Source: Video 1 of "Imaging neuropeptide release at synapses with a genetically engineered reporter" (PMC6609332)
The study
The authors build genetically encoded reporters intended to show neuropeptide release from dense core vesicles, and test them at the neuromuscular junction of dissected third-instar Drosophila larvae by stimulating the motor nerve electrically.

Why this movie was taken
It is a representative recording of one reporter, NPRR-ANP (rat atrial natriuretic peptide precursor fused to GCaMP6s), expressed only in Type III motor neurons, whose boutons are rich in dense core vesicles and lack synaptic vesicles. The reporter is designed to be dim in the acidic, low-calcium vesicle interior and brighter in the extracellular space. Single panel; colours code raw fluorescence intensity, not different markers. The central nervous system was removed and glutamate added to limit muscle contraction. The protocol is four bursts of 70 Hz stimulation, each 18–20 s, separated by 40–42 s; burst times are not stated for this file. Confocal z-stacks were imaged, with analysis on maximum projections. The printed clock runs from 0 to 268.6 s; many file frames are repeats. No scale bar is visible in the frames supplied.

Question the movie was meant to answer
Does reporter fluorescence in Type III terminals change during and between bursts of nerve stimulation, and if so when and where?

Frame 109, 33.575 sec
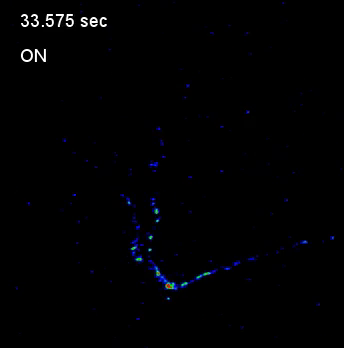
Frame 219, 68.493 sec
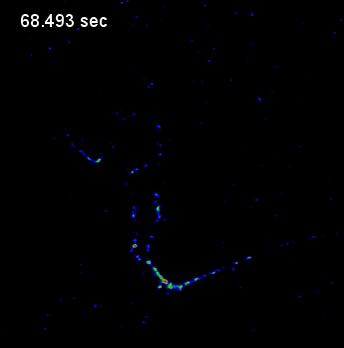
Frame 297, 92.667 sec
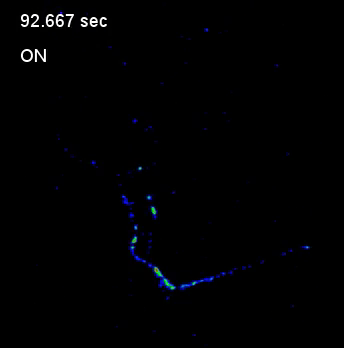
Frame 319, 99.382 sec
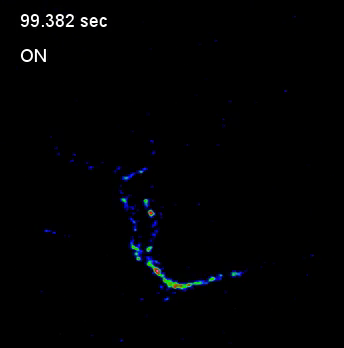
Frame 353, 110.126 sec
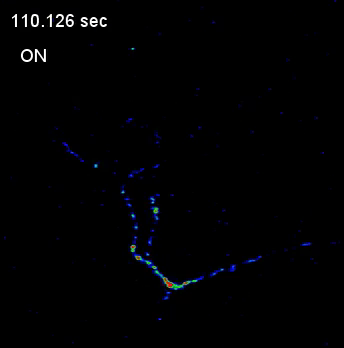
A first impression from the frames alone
The response grows and starts sooner over three bursts, then is smaller in the fourth. Seen: burst-averaged signal was about 1.2, 1.4, 1.9 and 1.7 times the preceding rest (colour-scale estimates from the notes). The rise was detected about 7-8 s after onset in burst 1, 4-7 s in burst 2 and within about 3 s in bursts 3 and 4, although the drive was nominally the same and the rests lasted about 40 s. Resting signal fell only by about a fifth, so a lower baseline alone does not explain the growth. Inference: the cut-off terminal may keep a memory of earlier firing for at least 40 s. Candidates are priming or capture of dense core vesicles near release sites, residual calcium, or modulator signalling. The smaller fourth response could mark the start of depletion of the mobilised pool. A gradual change in nerve recruitment or focus could mimic this.

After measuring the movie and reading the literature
Peptide reporter brightened sooner in later nerve bursts
In one fly nerve ending given four bursts of stimulation, a peptide-release reporter barely changed for the first 5 seconds of bursts one and two but was already brighter in bursts three and four; the paper already reports that responses grow, and why this one also began sooner is untested.

What cannot be tested comes first: there is one movie of one terminal, with no calcium signal or reference marker from it, no measure of axial motion and no varied rest. The cause of what follows is therefore open.

Type III boutons at the fly neuromuscular junction are packed with peptide vesicles. The movie follows a reporter carried in them over four identical nerve bursts. I removed repeated frames, inverted the colour scale and measured 201 images.

The first reader's ordering holds: mean signal was 1.28, 1.47, 2.11 and 1.77 times rest. Only the step up to burst 3, and burst 4 over burst 1, are resolved; the step from 1 to 2 and the drop from 3 to 4 are not. In roughly the first five seconds bursts 1 and 2 sit at 1.03 and 1.14, within 69 overlapping sham windows (maximum 1.19), while bursts 3 and 4 reach 1.98 and 1.44. The early rise is greater in burst 3 than 2 in 13 of 15 patches of the arbor. This is a step, not a trend: sustained onset was 6.7, 9.4, 1.3 and 5.4 s, and neither time to peak nor the response centroid shortens.

Movement is the first rival. The tissue twitches most in burst 1, and correcting for displacement removes the difference between bursts 1 and 2 and leaves burst 4 marginal. It does not remove burst 3. Bursts 2 and 4 move equally in their first six seconds yet differ in signal. The twitch begins about 1.3 s into burst 1 while the reporter is flat, so the nerve bundle was driven; whether the Type III axon fired is unknown.

The paper reports and plots the growth in eight preparations. There the fourth peak is the largest, so the smaller fourth response here is not evidence of depletion. It gives one peak-time range and does not compare bursts. By eye, its two NPRR-ANP traces peak earlier in late bursts, but burst 2 already starts rising within seconds in both. Cytosolic calcium rises promptly in every burst, though its peak grows about a fifth. NPRR-dTK responses shrink; its main peak comes sooner in burst 2, but it has an early hump in burst 1 and a late peak in burst 3.

So the growth is already published, and the earlier start is a weak lead from one terminal. Vesicle priming is a fair inference and no more. The searches found no report of a shortened lag, but older work on vesicle mobilisation here was not reachable. Measuring lag per branch in the eight existing recordings, beside GCaMP6s and a calcium-insensitive marker, would settle it.

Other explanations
1. Contraction or focus (30%). For: mean displacement 1.99, 1.19, 0.87, 1.13 px, largest where response is smallest; regression -0.20 ± 0.09 per px leaves S2-S1 at 0.08 ± 0.17 and S4-S1 only 0.32 ± 0.18; after 5 s in burst 4 signal and displacement correlate at -0.60 (p=0.05). Against: S3-S1 stays +0.62 ± 0.19; within bursts the correlation is otherwise weak or positive (0.35, 0.54, 0.32, 0.00 overall); first-6-s displacement equal in S2 and S4 (0.81, 0.83 px) with signal 1.08 and 1.48. Stacks are z-projected, but axial motion cannot be measured.
2. Growing calcium entry or Type III axon recruitment (20%). For: GCaMP6s peaks grow in Fig. 2B and bouton GCaMP6s peaks mid-burst in TNTimp; muscle twitch does not show that the Type III axon fired. Against: prompt GCaMP6s rise in Fig. 2B; stimulus twice contraction threshold; at 50 Hz NPRR-ANP is already 82% of its 70 Hz value with GCaMP6s near 48%, so a fifth more calcium should not double it (inference across preparations).
3. Labelled vesicles replacing unlabelled ones at release sites, the authors' suggestion for the small S1: fits growth, less clearly earlier start; overlaps the leading account.
4. Lower baseline or display clipping (10%): rest falls about 22%; absolute increments also rise then drop (250k, 427k, 838k, 567k); order survives pedestal tests.

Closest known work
PMC6609332 (source; opened) is nearest: same growth in size, same reporter and protocol, n=8. Left as new: only a per-burst comparison of early signal, in one terminal.
PMC10357034 (opened at passages): fusion pores of dense core vesicles at the same junction; cAMP/PKA raises full fusions. Possible mechanism; spontaneous events in Type Ib boutons, no repeated bursts.
PMC11964291 (abstract, and keyword read that hit only references): 24 h silence boosts later vesicle fusion and calcium influx in mouse neurons; opposite sign, longer timescale.
PMC4341531 (abstract only): without CAPS, remaining fusion needs prolonged stimulation; mutation, not firing history.
PMC5816177: not in the open collection. Work by Shakiryanova, Levitan and colleagues on activity-dependent vesicle mobilisation and capture at this junction is recalled from memory, not returned by searches: a lead, not a test.

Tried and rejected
Baseline fall and colour-map clipping do not change the order. Saturation: bright (>230) pixels are few (22-110) and most numerous in burst 3, so would hide growth. Registration: same with and without. Repeated frames removed. Burst 4 depletion not resolved. Steady shortening of time to peak: measured and not found. A 15-frame sham test gave one usable window, replaced by the early-window sham, n=69 overlapping. Published traces read by eye; figure files were not readable in the sandbox.

